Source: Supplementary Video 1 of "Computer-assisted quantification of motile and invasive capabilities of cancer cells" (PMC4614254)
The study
The authors build 2D and 3D cell migration assays with image-analysis software, and test how growth factors and inhibitors affect the motility of human medulloblastoma cells.

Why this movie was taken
It is a live example of the microbead assay. DAOY human medulloblastoma cells were grown on the surface of a Cytodex microcarrier bead, which was embedded in bovine collagen I. This is taken to be the sample without added growth factor; a companion movie shows DAOY cells with 20 ng/ml HGF. Cells express lifeact-EGFP, which labels F-actin. EGFP fluorescence is shown in inverted greyscale, so dark means bright signal. Single panel, widefield fluorescence microscope, 20x objective, one frame every 30 min for 18 h (37 frames). The printed clock, which starts at -00 and ends at 17:59, is read as hours:minutes. Scale bar 50 µm.

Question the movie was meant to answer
What do the cells on the bead do over 18 h in collagen, do any change position relative to the bead surface, and in what direction?

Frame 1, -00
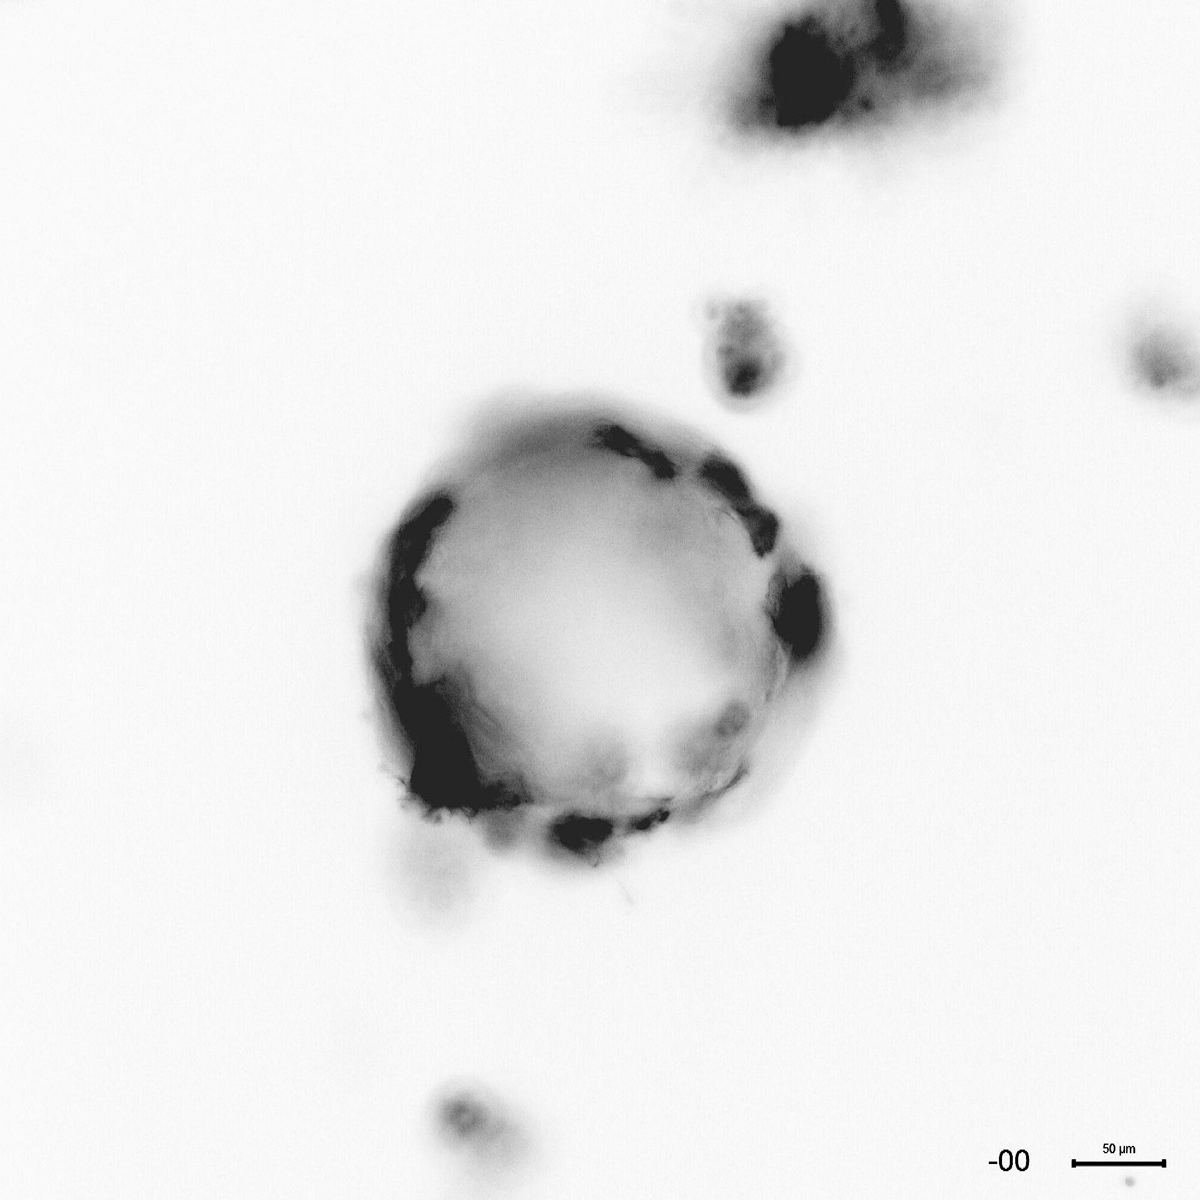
DAOY medulloblastoma cells are coating a Cytodex microcarrier, a solid sphere that serves as their home substrate, and fibrillar collagen I surrounds both. A cell here can keep its adhesions to the bead and crawl along the curved surface, or it can grip collagen fibres through integrins, push out actin-driven protrusions and pull itself into the gel. Lifeact-EGFP reports where F-actin is concentrated, so it shows cell bodies, cortex and protrusions. The assay asks which of these the cells do over 18 h, presumably on their own basal drive, since no HGF is thought to have been added to activate c-MET.

At the start, almost all the cells around this bead are still attached. They cover it unevenly: a thick, continuous group lies along one flank, while elsewhere single cells or pairs are flattened against the curve with bare stretches between them. One cell bulges outward and is probably less spread. The thick group already bears short, ragged actin-rich projections facing the collagen, and a faint thread lies just beyond a neighbouring cell, so some cells may be probing the matrix. None has visibly invaded as an elongated cell. The compact, rounded cells lying apart in the gel probably came loose during embedding, though one frame cannot show this. Cells above and below focus add haze.

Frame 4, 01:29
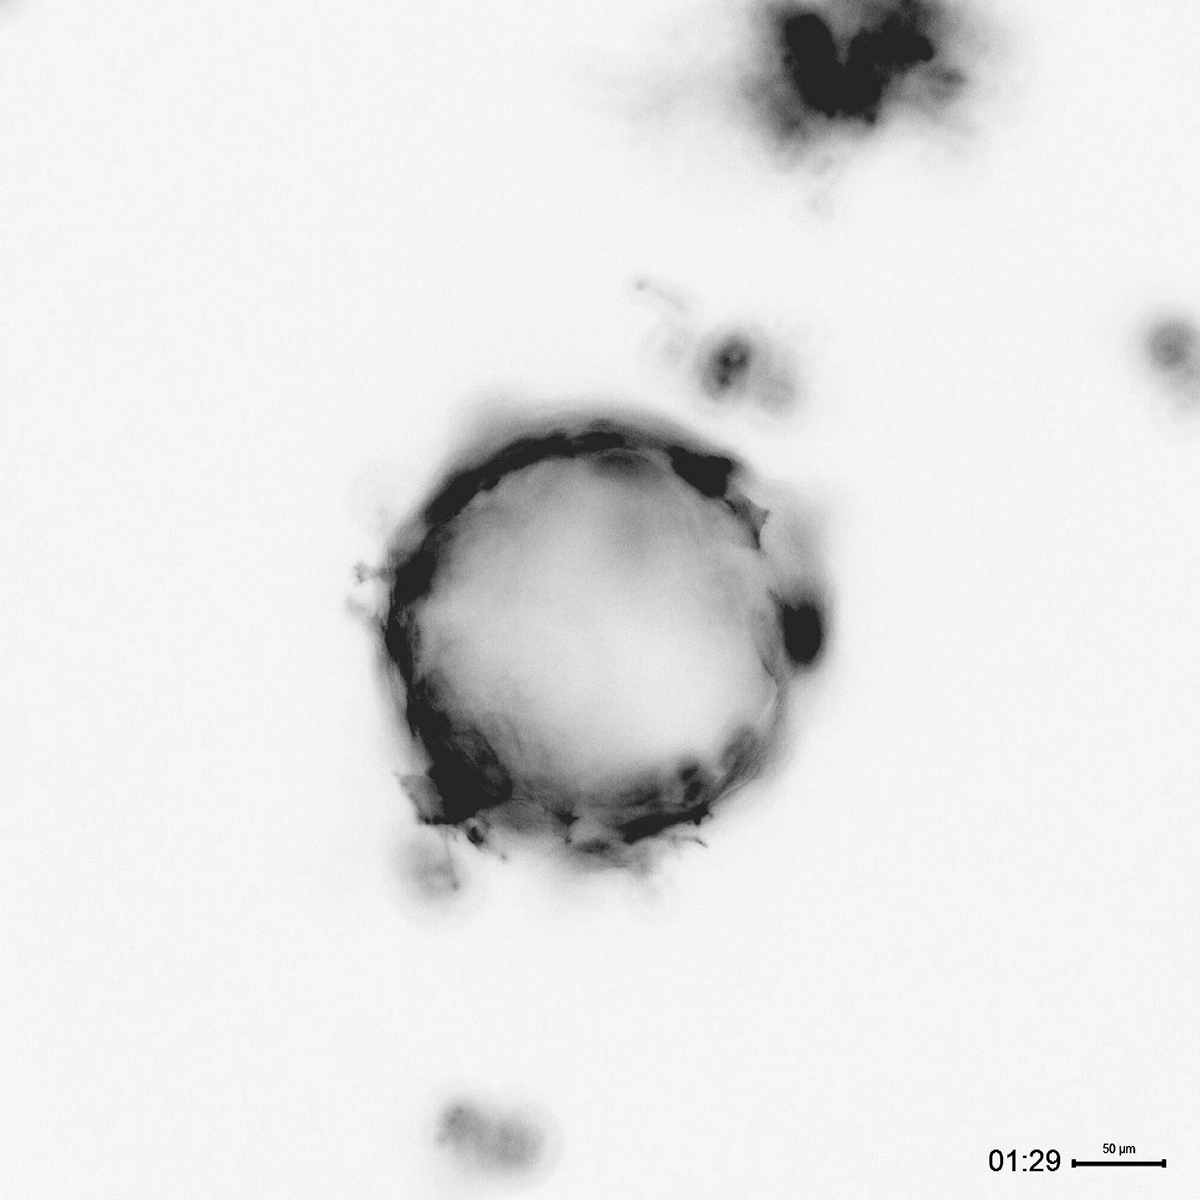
The DAOY cells are mainly spreading and crawling along the bead, while their edges begin to test the collagen. Within about an hour, the bare arc between the thick flank group and the neighbouring cells filled in: one of those cells first sent a thin actin-rich process along the curve, and then the whole stretch became a continuous band. That is quick for a gap of roughly 90 µm, so cells already lying just above or below focus there probably contributed. Cells on the far side of the thick group also flattened into a longer strip, while the bulging cell stayed compact.

Outward, protrusions from the flank now reach some 15–20 µm into the gel, probably pushed by actin polymerisation and anchored by integrins. No cell body has followed them, so this is probing rather than invasion. One isolated cell nearby has extended a thin process away from the bead, showing that it is alive and can engage collagen without the bead.

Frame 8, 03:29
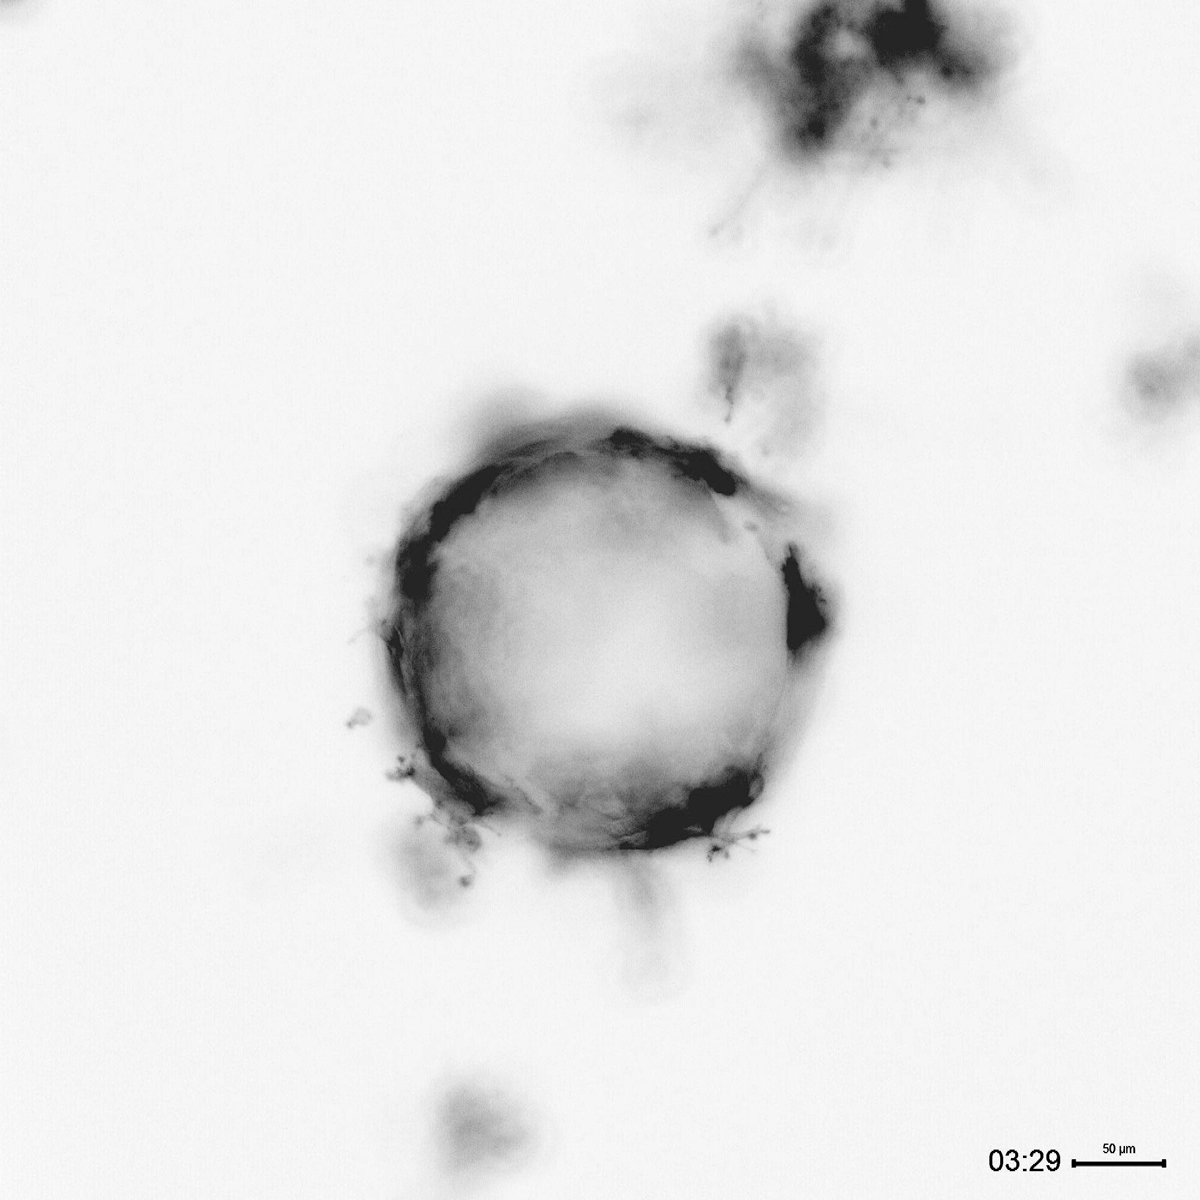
The DAOY cells keep crawling on the bead, but their protrusive effort is turning towards the collagen. The bulging cell flattened along the curve by 02:29, then built a blunt outward point while keeping a broad base on the bead, so it is testing both substrates. Across the bare gap, its neighbour withdrew a process that had followed the surface and now sends a faint one off at a tangent into the gel.

The longest process extends outward beside the gathered cells opposite the thick arc, growing from about 35 to 70 µm between 01:59 and 03:29. It is out of focus, so it could be a long protrusion or the front of an invading cell; no body has clearly left. Shorter processes are now branched with knobbed tips, probably where they grip collagen fibres. The nearby isolated cell replaced its outward process with one facing the bead, so its polarity is not fixed.

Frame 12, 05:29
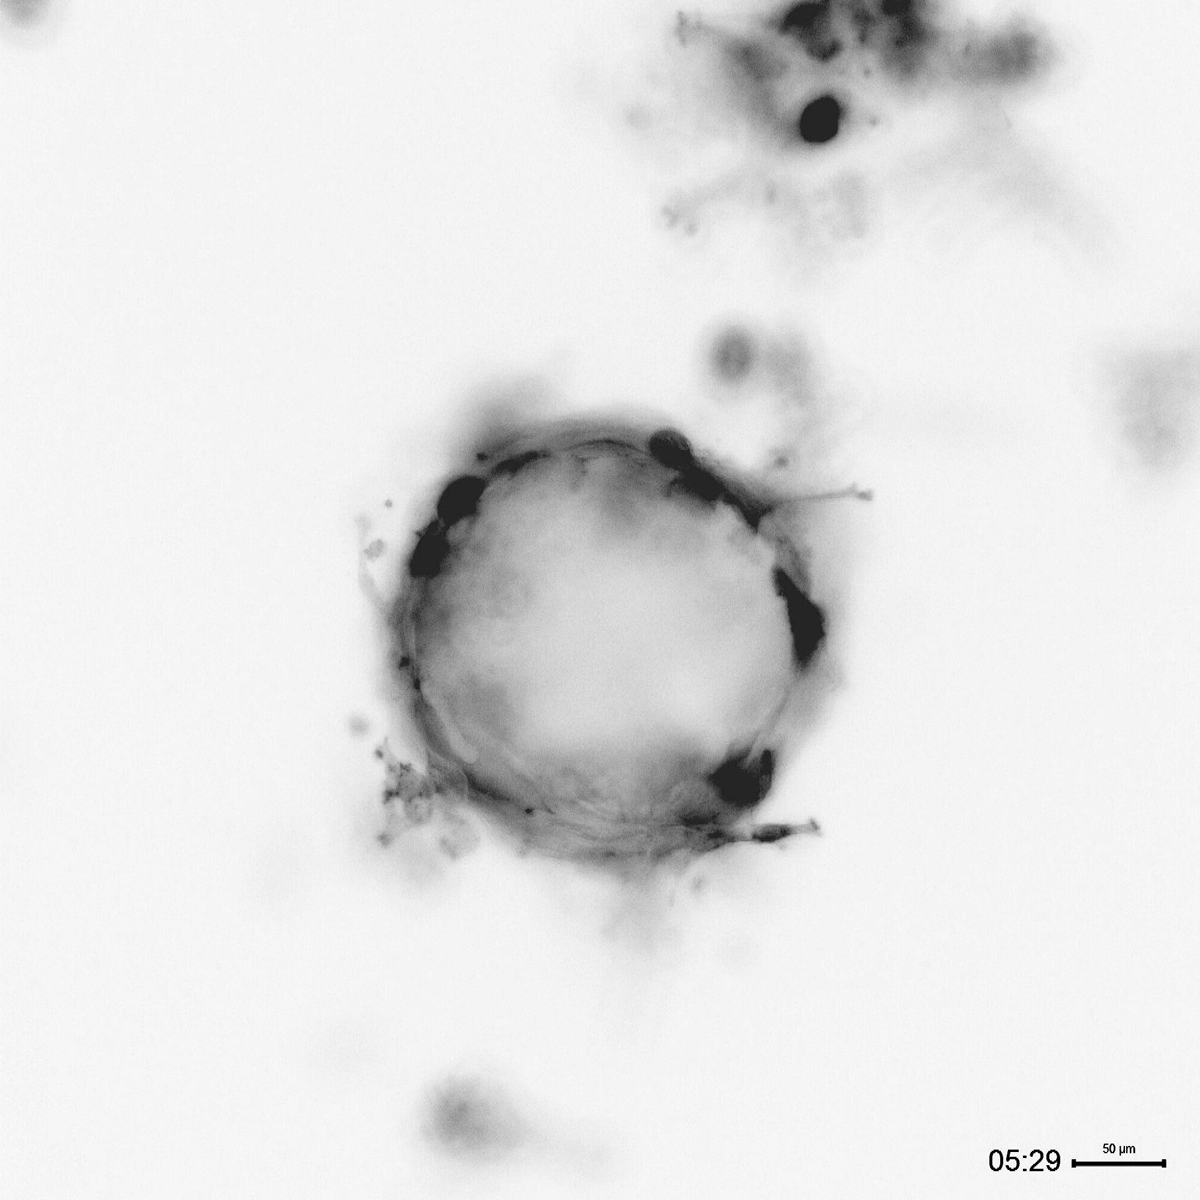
The DAOY cells now concentrate their effort in fewer, longer protrusions, and a first body begins to peel away from the bead, while several others pull in and round up. At the ragged end of the thick arc, a pale, speckled, actin-rich body with fine processes at both ends lay outside the coat by 04:59, with a gap opening behind it. At 05:29 another pale body still bridges it to the curve, so it is probably a cell shifting its grip from bead to collagen.

The cell across the bare gap has turned its faint tangential process into a straight, fork-tipped one reaching about 55 µm into collagen; most of this growth came after 04:29. Opposite the thick arc, the gathered cells separated: one compacted on the bead, while beside it a short branched process thickened to roughly 50 µm as the neighbouring body thinned, so cell contents may be following.

Probing remains reversible: the once-bulging cell withdrew its outward point, rounded, then stretched along the bead again. The rest of the thick arc broke into compact cells and thin strands, probably through contraction or crawling out of plane. The isolated cell lost its process and rounded. The blurred long process has faded without a body emerging.

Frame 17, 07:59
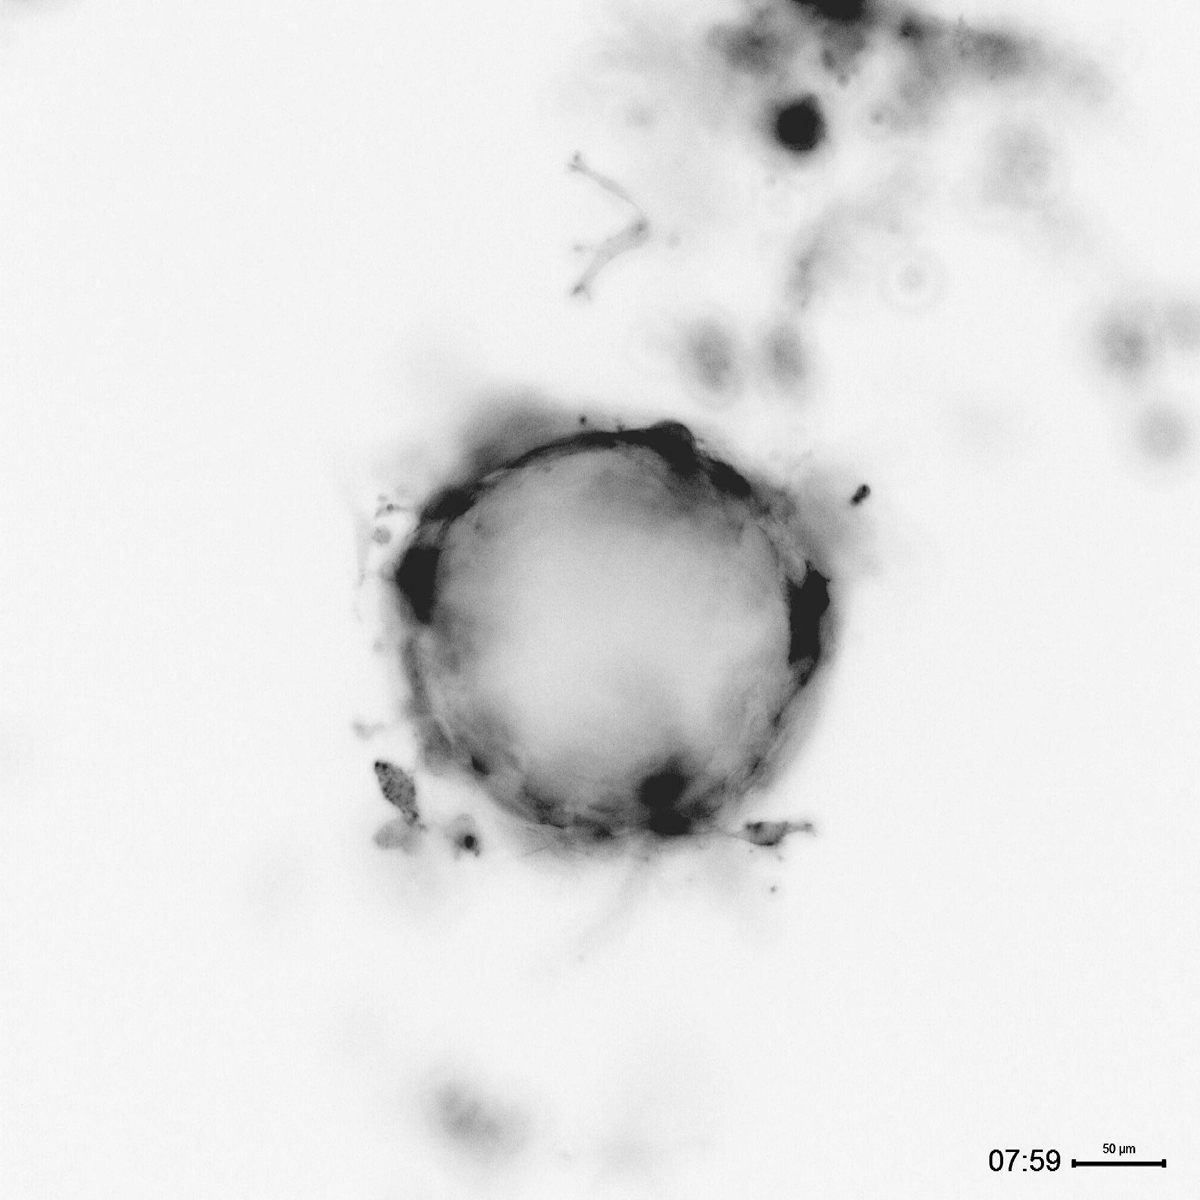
Several pale bodies have now parted from the bead, while other DAOY cells lose their hold on the collagen or keep crawling. At the end of the thick arc, the speckled body was clear of the coat by 05:59 as a spindle about 65 by 20 µm, centred some 30–35 µm beyond the bead edge, and two more pale bodies lay beside it. That size suits a whole cell, so these are probably cells that exchanged the bead for collagen; having left, they have hardly moved farther.

The short branched process beside the compacted cell became a second small spindle, joined to the bead by a thin thread and bearing its own processes front and rear, so it too is probably a cell leaving. In contrast, the straight process across the former bare gap thinned and broke by 06:29, leaving its actin-rich tip about 50 µm out. Probably the tip stayed anchored to fibres while the cell pulled back.

Along the bead, the compacted cell appears to have moved about 40 µm over 2.5 h, and a cell that had rounded on the upper curve flattened after 06:59. Faint processes still reach outward from the underside. From the separate cluster, a pale body with a finger-like front was free in the gel by 06:59, so this gel permits migration.

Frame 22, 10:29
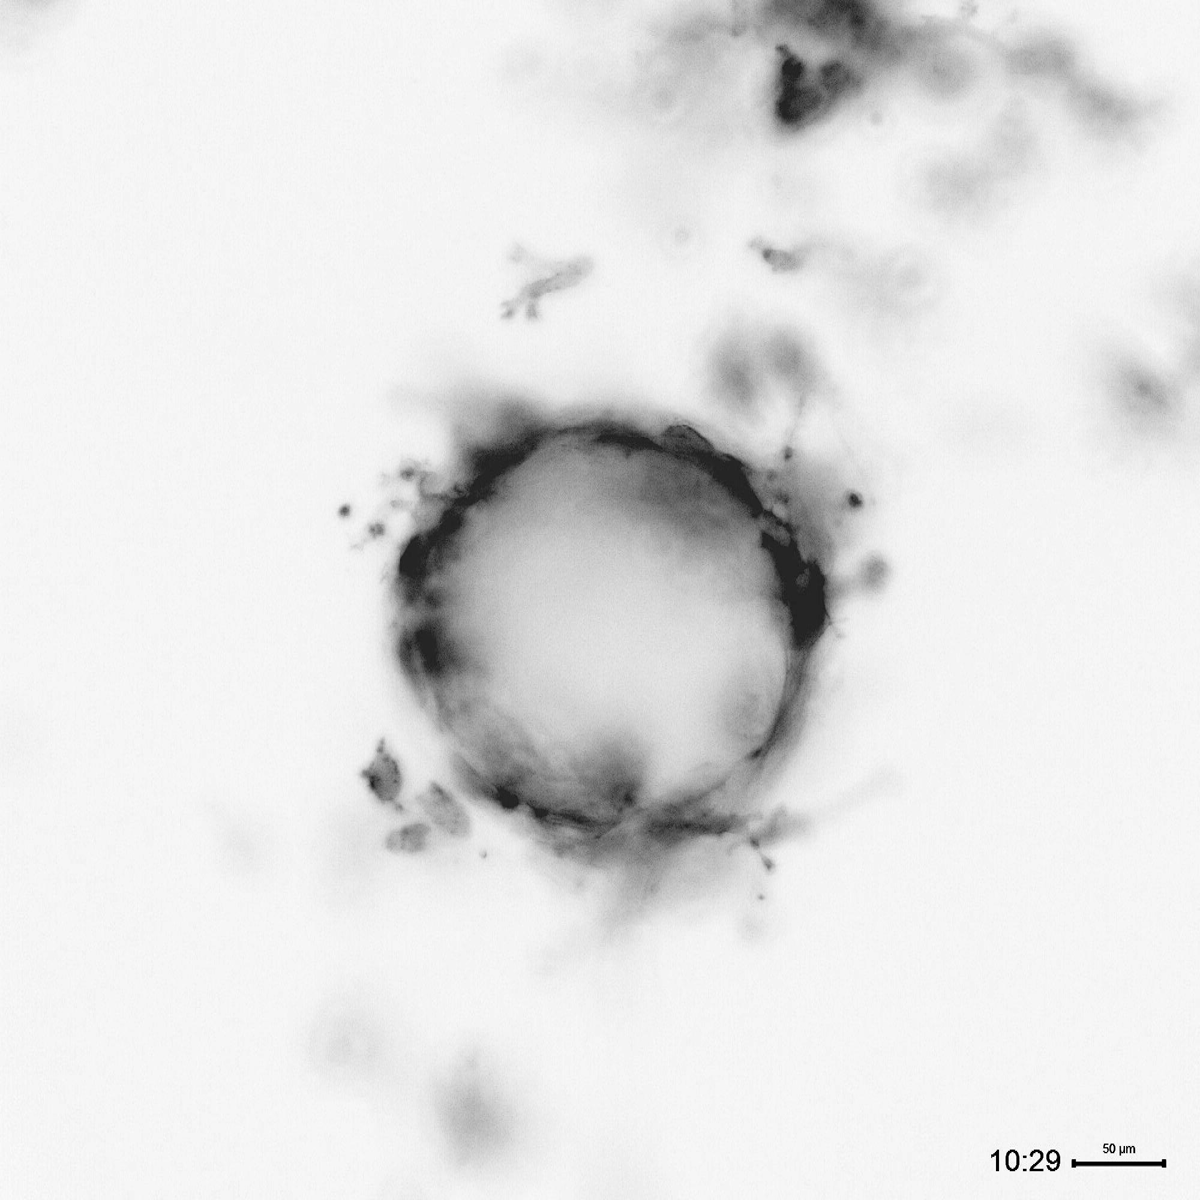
The DAOY bead cells are still crawling, while bodies already in the collagen do most of the exploring. The small spindle beneath the bead rounded at 08:29, then polarised: by 09:29 a broad process ran outward from it, and by 10:29 this reached about 65 µm beyond the bead, out of focus. The body itself stayed where it was, so its front is extending without its rear releasing.

Behind it, on the underside, the compact rounded mass on the bead flattened after 07:59, and by 09:59 an actin-rich band ran off the curve at a tangent, some 20 µm past the edge and almost touching the spindle. Most of the band still lies on the bead, so this is a second, shorter attempt at exit.

Near the thick flank, the speckled body rounded at 08:29 into a sphere about 20 µm across, the size of a whole rounded cell, then regained short projections by 10:29; it did not divide. The once-bulging cell spread along the curve by 08:59, and knobbed threads on the thick flank have left dots, probably anchored remnants.

The free pale body near the separate cluster stretched to more than 90 µm by 09:29, then shortened, shifting roughly 50 µm since 07:59, as expected of front extension followed by rear retraction.

